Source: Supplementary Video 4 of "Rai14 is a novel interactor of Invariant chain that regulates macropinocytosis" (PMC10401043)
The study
The authors use the human melanoma line MelJuSo, a model for antigen-presenting cells, and mouse dendritic cells to ask what Rai14, a binding partner of Invariant chain (an MHC II chaperone), does in uptake at the cell surface and in cell migration.

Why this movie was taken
It is the control siRNA condition, to be compared with cells silenced for Rai14. MelJuSo cells express PH-PLCδ-GFP, a biosensor for the plasma membrane lipid PtdIns(4,5)P2 (green). Alexa 647-labelled antibody against HLA-DR (L243), added to the medium immediately before imaging according to the caption, reports MHC II (red). Three panels show the same field: left, merge; middle, MHC II alone in grey; right, PtdIns(4,5)P2 alone in grey. Live spinning disk confocal imaging, one frame every 30 s, 27 frames; printed clock (min:s) runs from 00:00 to 13:00. No scale bar is visible in the frames.

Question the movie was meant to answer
How do the PtdIns(4,5)P2 and MHC II signals behave over time at membrane ruffles and any macropinosomes in control cells?

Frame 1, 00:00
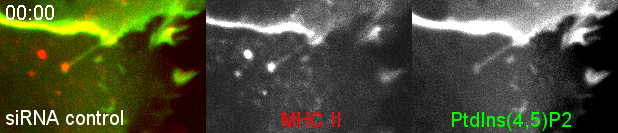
At the edge of these MelJuSo melanoma cells, plasma membrane carries both markers of the experiment. PH-PLCδ-GFP is held at the inner leaflet by PtdIns(4,5)P2, a lipid that helps organise cortical actin, while L243 binds HLA-DR from outside. In other macropinocytic cells, actin pushes up ruffles that fold back and fuse, enclosing fluid and surface proteins; PtdIns(4,5)P2 then falls as the cup seals, whereas receptor-bound antibody stays with the vesicle. Losing the lipid sensor while keeping MHC II would therefore mark internalisation. This control sets the normal course against which Rai14 silencing is judged.

At the start, the cell margin is already ruffled: folds at the free edge are rich in PtdIns(4,5)P2 and also carry MHC II, including the V-shaped fold in the close-up, above thin, faint projections. The brightest band, strong for both, is probably a contact between two cells, where two membranes lie together. From it a straight process, positive for both markers, runs to an MHC II-bright spot; it could be a membrane tubule or a protrusion lying over the neighbour. Other spots have MHC II with little PtdIns(4,5)P2, as expected of endosomes, though antibody clumps on the surface remain possible. No closed, ring-shaped macropinosome is evident yet.

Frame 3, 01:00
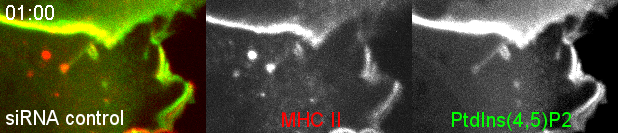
The free edge is actively ruffling: within a minute the separate folds reorganise into a nearly continuous curved ruffle. The fan-shaped fold first shrinks to a hook while the V-shaped one brightens for both markers; by 01:00 a sheet spans the gap between them and a second fold curls outward below. This speed suggests actin-driven protrusion. PtdIns(4,5)P2 and MHC II rise together, so much of the gain may simply be membrane stacking rather than new lipid synthesis. The bay between the folds looks cup-like but remains open.

Near the cell contact, a small spot becomes an elongated loop carrying both markers, perhaps a small dorsal cup or newly closed vesicle; its retained PtdIns(4,5)P2 would fit an early stage. Lower down, a large arch with a thick MHC II-bright wall appears at 00:30, and arches remain there at 01:00. It looks like a macropinosome that has lost its lipid, but at 00:30 it lies just outside the thin edge of the sensor-positive lamella, with almost no sensor signal in its wall or around it. It is therefore more probably the bulging surface of another cell that does not express the sensor, and says nothing about lipid loss. The MHC II spots scarcely move.

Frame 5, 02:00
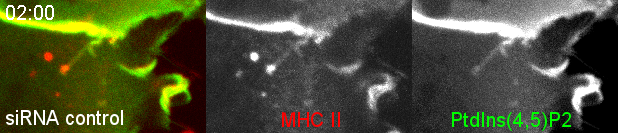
The connected ruffle breaks into two folds that are carried back from the edge, the usual next step in a ruffle's life. By 01:30 the bridging sheet is gone. The upper fold then bends and swings inward, ending as a crescent behind a dim, thin sheet whose margin reaches toward the neighbouring cell. Retrograde actin flow probably pulls it back. The lower fold curls over and by 02:00 has collapsed into a compact, thick-walled fold around small pockets, the most cup-like shape so far. One pocket looks almost enclosed, but a single optical section cannot show that it is sealed. Both folds keep PtdIns(4,5)P2 and MHC II together, so neither shows the lipid loss expected after closure.

The loop near the contact opens into a branched hook joined to the contact, so it was probably a surface fold rather than a closed vesicle. The lower MHC II-lined arcs mostly leave view without their fate being visible, while the MHC II spots persist with little movement.

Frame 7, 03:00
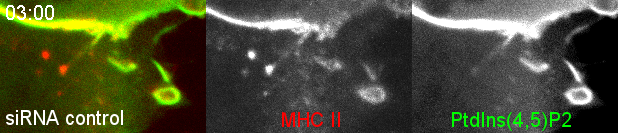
The lower ruffle completes the cup-to-ring step: by 02:30 its folds have joined into a continuous ring with a stalk of folded membrane on top, and by 03:00 the ring is slightly smaller and further inward, with the stalk drawn out into a straight fold beside it. This is the best macropinosome candidate so far, because its formation from a ruffle was seen. Actin-driven folding probably brought the rims together, but one optical section cannot tell a sealed vesicle from a deep cup still open above or below.

PtdIns(4,5)P2 remains strong all around the ring, along with MHC II. The membrane therefore still has its plasma membrane lipid identity, which fits an open cup or a vesicle too young to have lost the lipid. MHC II signal also fills much of the interior and, at 03:00, extends onto the shoulder facing the cell body, perhaps trapped antibody or out-of-focus membrane.

The upper crescent moves further inward and shortens without forming a ring. It may be subsiding, or only turning out of the optical section.

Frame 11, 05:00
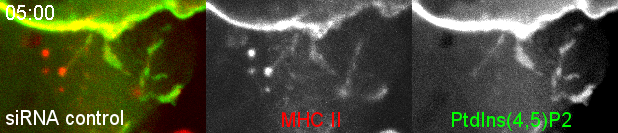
The ring loses its PtdIns(4,5)P2-rich wall while part of its MHC II stays behind in one place. At 03:30 it is smaller but still has a strong lipid rim; at 04:00 it is a dimmer filled disc, with both markers gathered in a bright patch on the side facing the cell body; at 04:30 it is a ragged remnant. The MHC II patch can be followed through these frames to a compact spot at 05:00. Over that last minute the lipid signal there drops to the level of the surrounding cytoplasm, most steeply between 04:30 and 05:00, whereas MHC II keeps about half its brightness. This is the change expected when a macropinosome closes and its lipid is hydrolysed or phosphorylated (PMC4179697), so internalisation of part of the ring is now the better reading. Sealing itself was not seen, and most of the ring's total MHC II also left the section, so a partly collapsed cup remains possible.

Meanwhile the thin lamella spreads outward past the ring. A new fold carrying both markers appears there at 04:00 and thickens, so actin-driven ruffling continues. The upper crescent opens into an oval patch at 03:30, then becomes a tapered fold reaching the cell contact. The neighbouring cell also bulges along its free edge, with a rim positive for both markers.

Near the stable MHC II spots, a round area excluding the PtdIns(4,5)P2 sensor but faintly MHC II-positive is clear at 03:30, faint at 04:00 to 04:30 and clear again at 05:00. It is probably a vacuole moving in and out of the section, perhaps an older macropinosome, though its origin was not seen.

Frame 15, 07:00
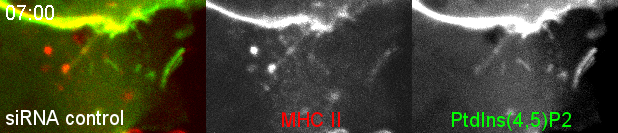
The lamella makes a second attempt at a cup, but this one unfolds instead of closing. By 05:30 its edge fold curls into a compact C-shape rich in PtdIns(4,5)P2 and MHC II, open toward the free edge. It splays into an angular fold by 06:00 and then straightens along the margin, appearing double by 07:00. No ring or lipid-poor vesicle is seen to form from it, so ruffling here probably often ends without uptake. MHC II dims more than the lipid as the fold opens, perhaps because less membrane or antibody is stacked there.

The inner folds thin and break into small PtdIns(4,5)P2-positive remnants. The MHC II spot derived from the earlier ring is present in every frame at nearly constant brightness, without lipid enrichment, and drifts slowly inward. A collapsed surface fold would be expected to disperse, so this strengthens the case that part of the ring was internalised, although a surface patch of antibody is not excluded. Outside the sensor-positive margin an MHC II-bright, sensor-free arch rises at 05:30 and sinks again, probably another cell's surface.

The vacuole glides steadily beneath the contact to the straight process while nearby MHC II spots barely move, so it is probably being transported or pushed individually.

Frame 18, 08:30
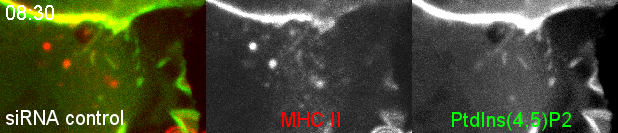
The free edge renews its ruffles: the old fold fails and new ones rise further along the margin as the lamella spreads. The double fold becomes a single tilted one by 07:30, bends at 08:00, and by 08:30 is a short PtdIns(4,5)P2-positive rod left behind the edge. Wedge-shaped folds carrying both markers replace it, so ruffling sites shift within a minute or so, probably following local actin assembly. None has closed.

Beside the lowest fold, a large arch lined by MHC II but lacking obvious PtdIns(4,5)P2 rises into view at 08:00 and sinks back by 08:30. It is thick-walled like the earlier arches, which lay outside the sensor-positive margin, so it is probably the same sensor-free neighbouring surface, now touched by the ruffle, rather than a macropinosome.

The MHC II spot that had drifted wavers until 08:00; at 08:30 a brighter, elongated one, also without lipid enrichment, lies well inward. If it is the same spot, such a jump suggests motor-driven endosome transport. The vacuole has largely stalled by the straight process.

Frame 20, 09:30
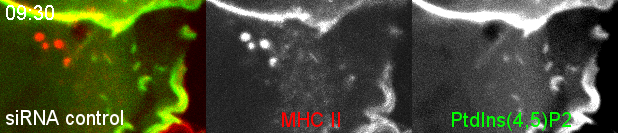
The free edge gathers its separate wedges into one continuous ruffle within 30 s: at 09:00 it is an S-shaped fold with two parallel PtdIns(4,5)P2 lines, probably the two membrane faces of a bent sheet. By 09:30 these merge into one thick band, strong for the lipid and also MHC II-positive, so the fold has probably pressed together or tilted. It does not enclose a ring. Behind it, a PtdIns(4,5)P2-positive remnant enlarges and curls into a small hook with faint MHC II, perhaps a small dorsal cup.

The drifting MHC II spot continues inward at 09:00. By 09:30 it is gone from that place and the two stable spots have become a cluster of four, mostly bright and lipid-poor. It may have joined them by fast motor-driven transport, but arrival from another focal plane or splitting of a spot is also possible. The vacuole looks about twice as large in section at 09:30 as at 08:30, through growth, fusion or better focus.

The lower arch seems to carry both markers at 09:00 because the ruffle drapes along it; where the arch is clear of the ruffle at 09:30 it has MHC II without the sensor. This fits a ruffle pressed against a neighbouring cell that does not express the sensor.

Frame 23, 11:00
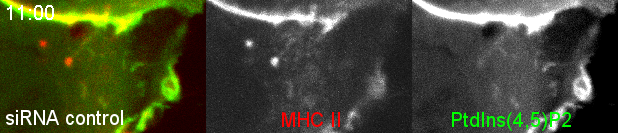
The cell margin now makes its second clear cup-to-ring transition. At 10:00 the upper end of the ruffle curls outward into a hook, and by 10:30 a tapered, continuous PtdIns(4,5)P2-rich ring stands there, separate from the lower fold. By 11:00 it is smaller, rounder and thicker-walled, with a short membrane tail. Actin-driven rim closure, perhaps with contraction, is probable, though the section cannot show sealing. The lipid is still strong, so the ring has not lost its plasma membrane identity. MHC II is dimmer than in the parent ruffle and diffuse across the ring. The small folds behind it shrink and fade.

The cluster of MHC II spots disperses: two bright ones move together deeper into the cell at 10:00 and leave view by 10:30, while the other two barely move. The extra spots were therefore probably endosomes passing through by motor transport, not joining the stable pair. The lower arch withdraws outside the sensor-positive margin, favouring a neighbour with little sensor.

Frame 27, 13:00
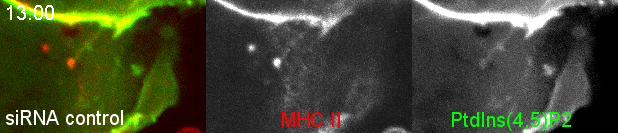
The second ring does not mature into a lipid-poor vesicle; it comes apart into a broad protrusion. By 11:30 its wall is a ragged patch, by 12:00 only one bright fold remains on a wider, dimmer area, and by 12:30 the margin is a smooth, tapered sheet that persists at 13:00. The sheet carries even PtdIns(4,5)P2 signal, slightly stronger at its borders, and faint MHC II. The cup was therefore probably still open and unfolded, so the lipid drop largely reflects loss of stacked membrane. A vesicle leaving focus remains possible, but no compact lipid-poor MHC II spot is left behind, unlike after the first ring.

The hook behind it becomes a filled disc at 12:00, then shrinks while keeping the lipid, more like a dorsal fold or bleb than a macropinosome. The MHC II-lined arch reappears outside the sensor-positive margin, with no sensor in or around it, again favouring a separate cell or fragment. The stable MHC II pair barely moves. The margin thus shows a second outcome for a ring: it can reopen into a sheet without evident uptake.

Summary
MelJuSo cells repeatedly raise membrane ruffles, probably through actin assembly, and these folds carry both PtdIns(4,5)P2 and surface MHC II. From 00:00 to 01:00 separate folds join into one curved ruffle. It breaks up by 02:00, and its lower part curls into a ring at 02:30. The ring shrinks, keeps its lipid rim until 03:30 and is a ragged remnant by 04:30. Part of its MHC II gathers on the side facing the cell body at 04:00 and remains as a compact, lipid-poor spot from 05:00 to 08:00, drifting inward. The lamella's next C-shaped fold, at 05:30, opens out by 07:00. New ruffles merge into a thick band at 09:30, form a second ring at 10:30–11:00, and unfold into a smooth protrusion by 12:30–13:00. Cups can therefore fail, and rim closure in one optical section does not guarantee uptake. Deeper in the cell, two MHC II spots stay nearly still while others visit and leave, probably endosomes on motor transport. The cell contact stays bright for both markers throughout.

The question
Largely answered for one ring. PtdIns(4,5)P2 and MHC II rise together in ruffles (00:00–02:00, 09:30), though stacked membrane may explain much of this. Both rings keep strong lipid signal while recognisable (02:30–03:30, 10:30–11:00). In the first, the MHC II patch can be followed from 04:00 to 05:00: lipid there falls to the cytoplasmic level while MHC II keeps about half its brightness, then holds steady to 08:00. PtdIns(4,5)P2 is known to fall on macropinosome closure (PMC4179697), so this favours internalisation, although sealing was not seen and most of the ring's MHC II left the section. The second ring unfolds without leaving such a spot (11:30–13:00). In the companion Rai14-silenced movie, an MHC II-filled ring keeps a lipid rim to 25:30, a contrast with the loss here; one example of each cannot establish what Rai14 does. The large MHC II-lined arches at the lower edge are not evidence of lipid loss, because they repeatedly lie outside the sensor-positive margin and probably belong to a cell without the sensor.

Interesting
MHC II-bright, lipid-poor spots are present at 00:00, although antibody was reportedly added immediately before imaging. They could reflect very rapid uptake, a delay before recording, or surface clumps. The spots are certain, their nature is not. An acid wash or surface quencher, with imaging begun before antibody addition, would distinguish these.

A straight process carrying both markers links the contact to one stable MHC II spot and remains, though fainter, at 13:00. It could be a membrane tubule anchoring an endosome, or a protrusion lying over the neighbour. Its persistence is clear, but continuity with the spot is uncertain. Z-stacks, electron microscopy or photobleaching recovery could test this.

A round vacuole excluding the lipid sensor glides beneath the contact from 05:00 to 07:00, stalls beside that process and looks larger from 09:30. It may be an older macropinosome being transported and then tethered. I am moderately sure it is a vacuole, less sure of its origin or growth. A dextran pulse with Rab5 and Rab7 markers, and microtubule depolymerisation, would test both ideas.

